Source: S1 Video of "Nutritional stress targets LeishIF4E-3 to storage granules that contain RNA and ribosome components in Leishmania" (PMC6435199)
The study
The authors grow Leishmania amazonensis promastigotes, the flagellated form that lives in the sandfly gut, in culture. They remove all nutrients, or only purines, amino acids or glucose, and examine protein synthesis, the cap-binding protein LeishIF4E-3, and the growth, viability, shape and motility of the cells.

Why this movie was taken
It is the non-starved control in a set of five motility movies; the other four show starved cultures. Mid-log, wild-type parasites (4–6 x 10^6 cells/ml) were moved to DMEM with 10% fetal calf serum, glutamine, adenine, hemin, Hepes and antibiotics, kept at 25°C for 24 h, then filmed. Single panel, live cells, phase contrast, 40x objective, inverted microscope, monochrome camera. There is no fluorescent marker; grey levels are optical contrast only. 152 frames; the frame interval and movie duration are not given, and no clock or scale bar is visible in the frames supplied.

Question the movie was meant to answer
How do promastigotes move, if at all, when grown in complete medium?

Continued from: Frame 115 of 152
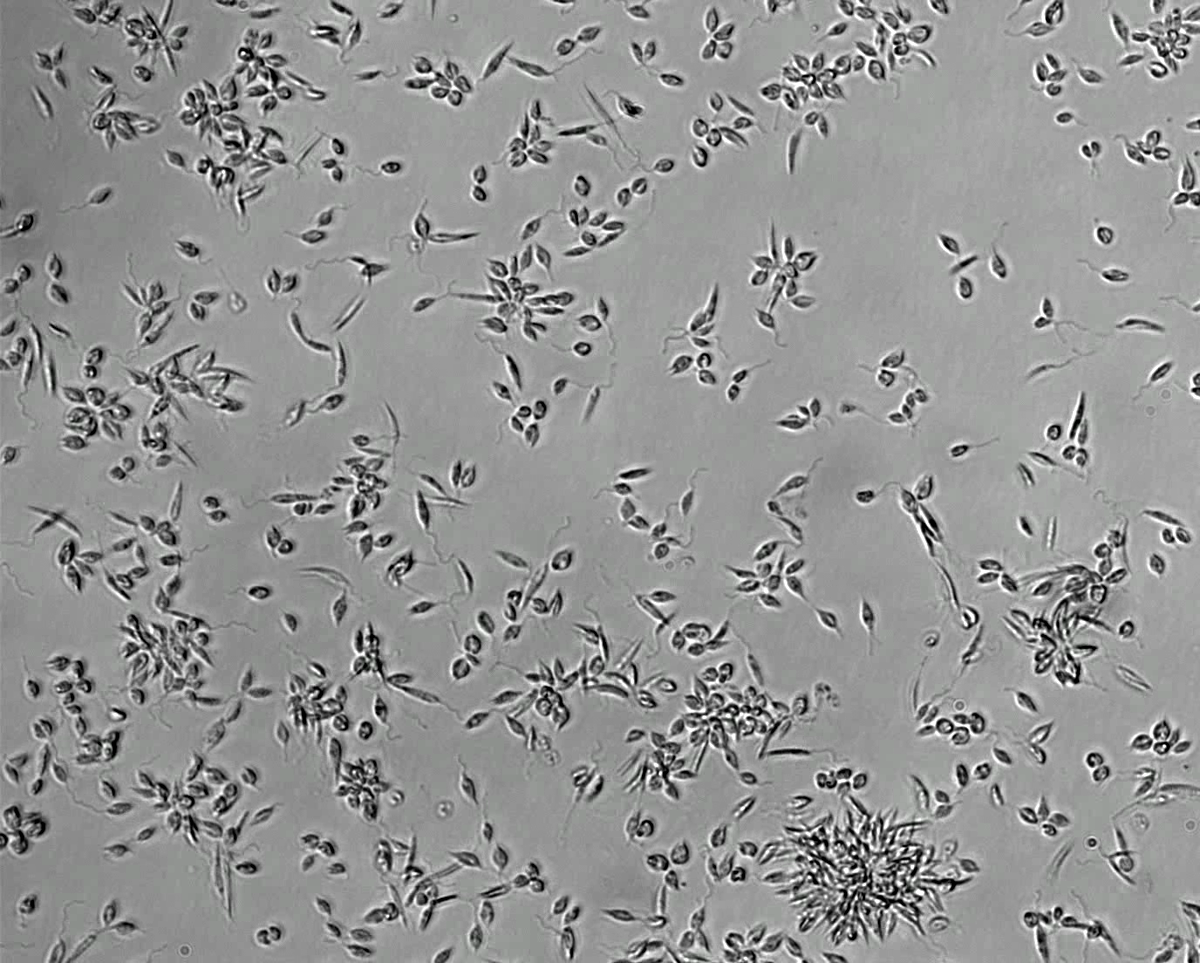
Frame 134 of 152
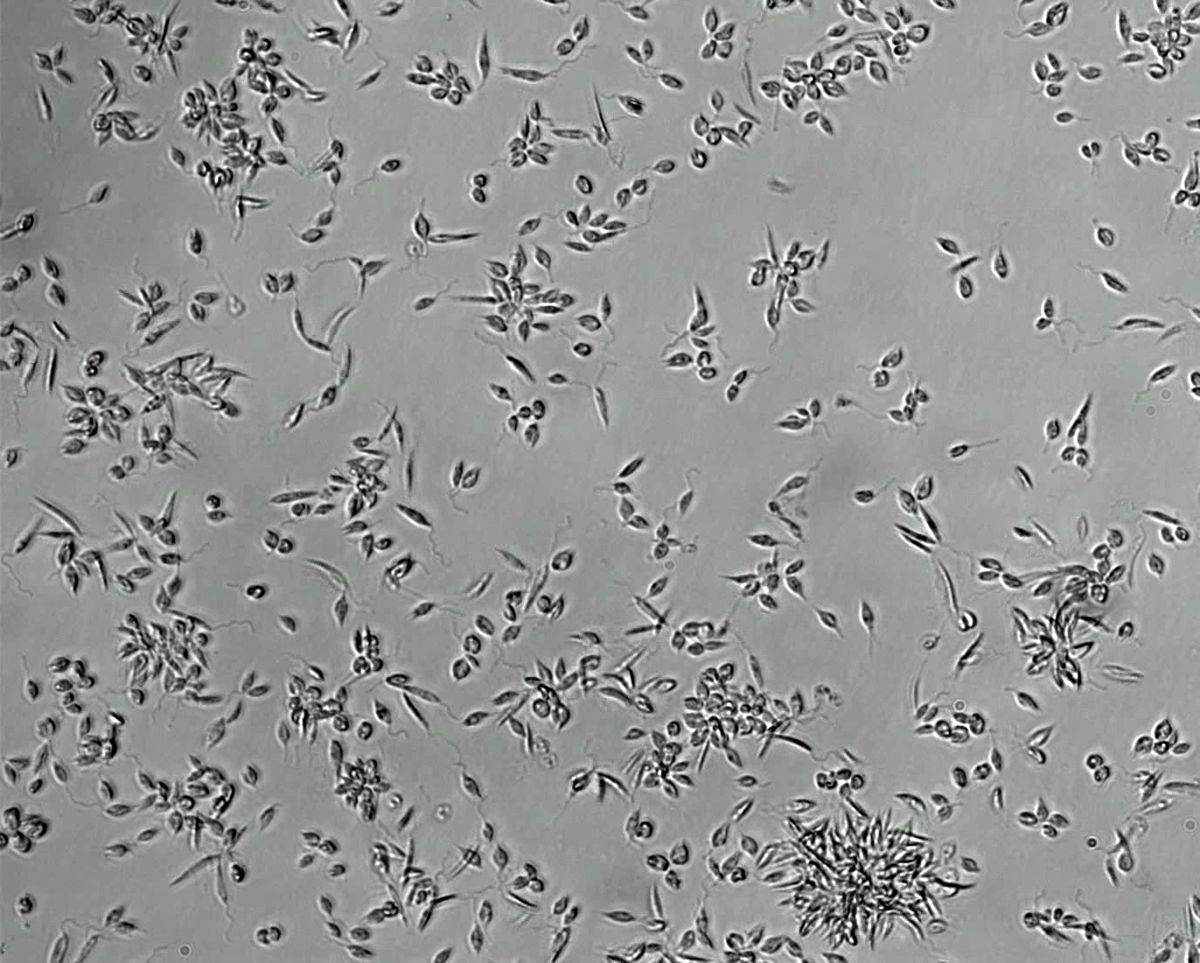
Contact is brief for some fed promastigotes and lasting for others. The swimmer that reached the upper cluster did not attach: it worked its way past the small group there and now lies on the far side, still moving. The pale cell in the open area just below is a different one, which came out of that small group in the last few frames. A second pale cell left the upper cluster, looped down at about a body length per frame and stopped against the rosette below, where it still lies. So the same kind of encounter can end in passing or in docking. At left centre the two slender cells that had crossed now lie apart, one of them moving up to join the slender cells above.

Other slender cells stay hinged as their flagella turn them. Below the left-centre cluster, a slender cell swings away from the body it had been lying against, making a V with the rears together and both flagella outward. Two bodies lay apart there earlier, so this is probably not a single cell splitting. At lower left a V that had closed opens again. One member carries its flagellum outward but the other shows none at its outer tip, unlike daughters joined at the rear, so adhesion is more likely.

Most ovoid groups hold their places while the large aggregate creeps steadily on.

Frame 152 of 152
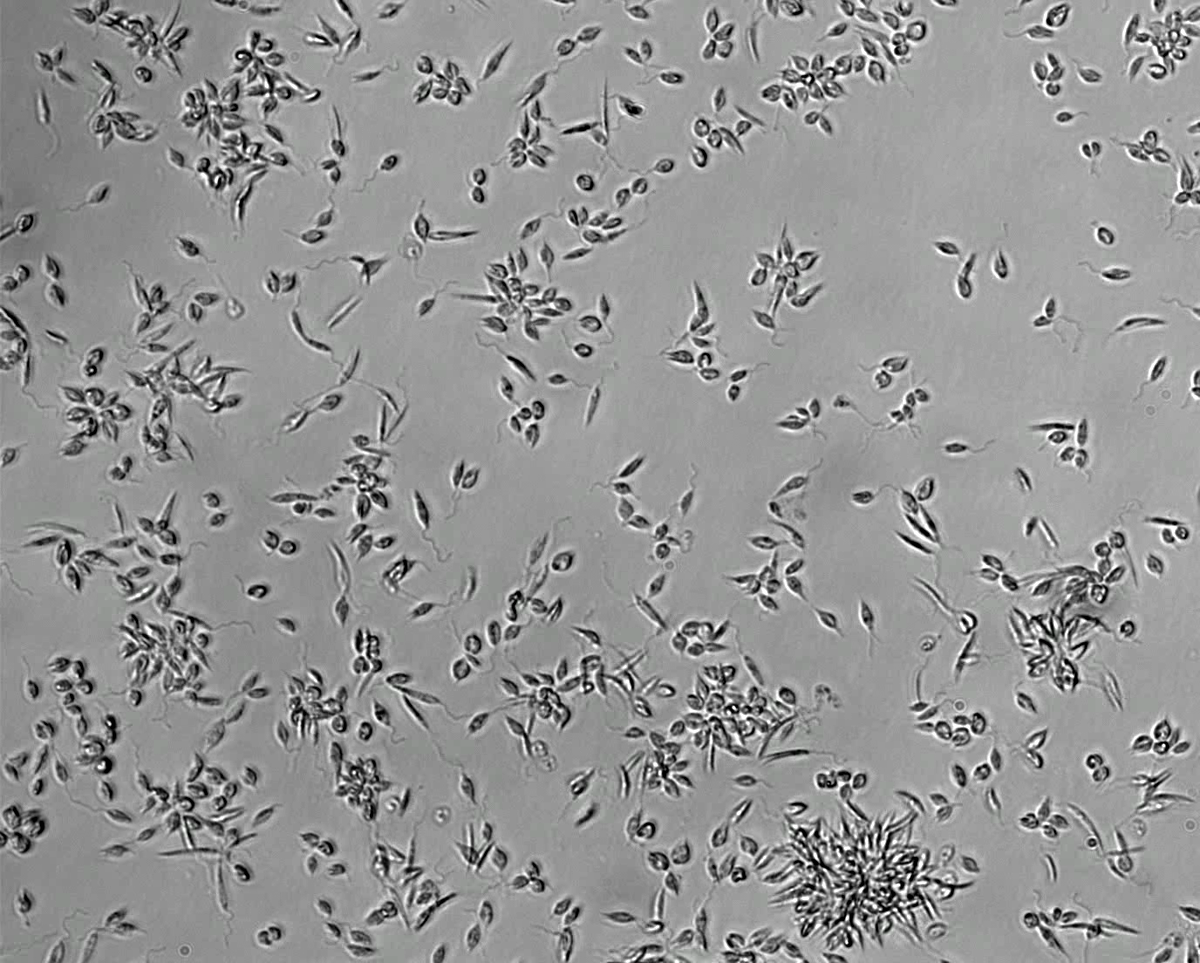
The fed promastigotes end the movie with flagella still powering both free swimming and turns about held ends. The pale cell below the upper cluster sweeps right and then curves upward round the cluster's edge, covering about seven body lengths in eight frames before slowing and being lost from view. Fast cells took much the same curve earlier, so one cell may be circling there, though its identity cannot be followed through the crowd. Another pale cell enters from the left edge and is soon beside the left-hand clusters, but the movie ends before showing whether it attaches.

At centre left, the slender cell that met a plumper one earlier sweeps from oblique to nearly level, then returns upright, still hinged at its flagellar end. The newcomer above the left-centre cluster stays with the slender cells there, their bodies shifting against one another. The lower-left V opens again to about a right angle. These joints suit adherent or entangled cells better than late daughters; none separates.

The ovoid groups hold their places. The large aggregate has crept about one and a half ovoid body lengths from where it began, so it moves as a unit. Complete medium therefore supports active but uneven motility, probably limited by tethering as well as by differences in beating, so low displacement alone would not prove flagellar failure.

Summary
Each promastigote carries a flagellum whose dynein-driven beating, known from other work, consumes ATP and pulls or turns the cell. No frame interval is given, so times are frame numbers. In this fed culture, slender cells did most of the moving while many ovoid cells held their places. Free swimmers were present from the first frames: two crossed the upper left by frame 15, and another ran from the upper to the right-hand cluster at about 18–33. From 46 to 115, three slender cells crossed the open upper-right area, their flagella ahead of them. Faster pale cells swept a curve below the upper cluster at about 56–64, 74–82, 108–114 and 132–146. Meanwhile many slender cells pivoted about a held end, often the flagellar end. Some encounters ended in passing and others in docking, as beside the rosette from about 132. No division was completed. The large aggregate crept steadily, about one and a half ovoid body lengths in all. Tethering probably turns much flagellar work into rotation.

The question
In complete medium the promastigotes move actively but unevenly: some swim many body lengths, many slender ones pivot, and many ovoid ones barely travel. The movie clearly answers whether they move. It partly answers how: where the flagellum of a free swimmer is visible it leads the body, as expected for the pulling tip-to-base beat (PMC7595685), and paths are often curved. Fast cells cover about a body length per frame and slow ones a fifth to a third. Without a time scale there is no true speed, and beat frequency and wave direction are not resolved. Neighbours that stay put argue against bulk flow. This control alone cannot show what starvation changes, and clustering would complicate comparing displacement between cultures.

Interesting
The large aggregate moved as a unit and at a nearly steady pace while clusters around it shifted about a tenth as far or less. Its members' pulls may not fully cancel, though local flow or a pull through the cells at its edge could contribute. I am sure of the shift, not its cause. Tracking aggregates with flow beads, with and without flagellar paralysis, would test this.

Mobility follows shape. In an automated count, a body still lay at the same place 19 frames later for 81% of ovoid cells but 56% of slender ones, although slender cells were also harder to detect twice. This could reflect cell-cycle stage, differentiation or adhesion. Shape-sorted tracking with kinetoplast and nuclear staining, plus gentle detachment, would separate these.

Several pivoting slender cells were hinged at the flagellar end with the pointed rear sweeping free, and one such joint formed when separate cells met at about frame 100. That points to sticky or tangled flagella, perhaps a first step toward a rosette, rather than late daughters, which stay joined at the rear (PMC10927142). A bent body at left, narrow in the middle and with a flagellum at each end, is the better candidate for late division. The geometry is clear; what makes the contact is a guess. Labelling flagellar membrane and following new contacts for longer would test it.

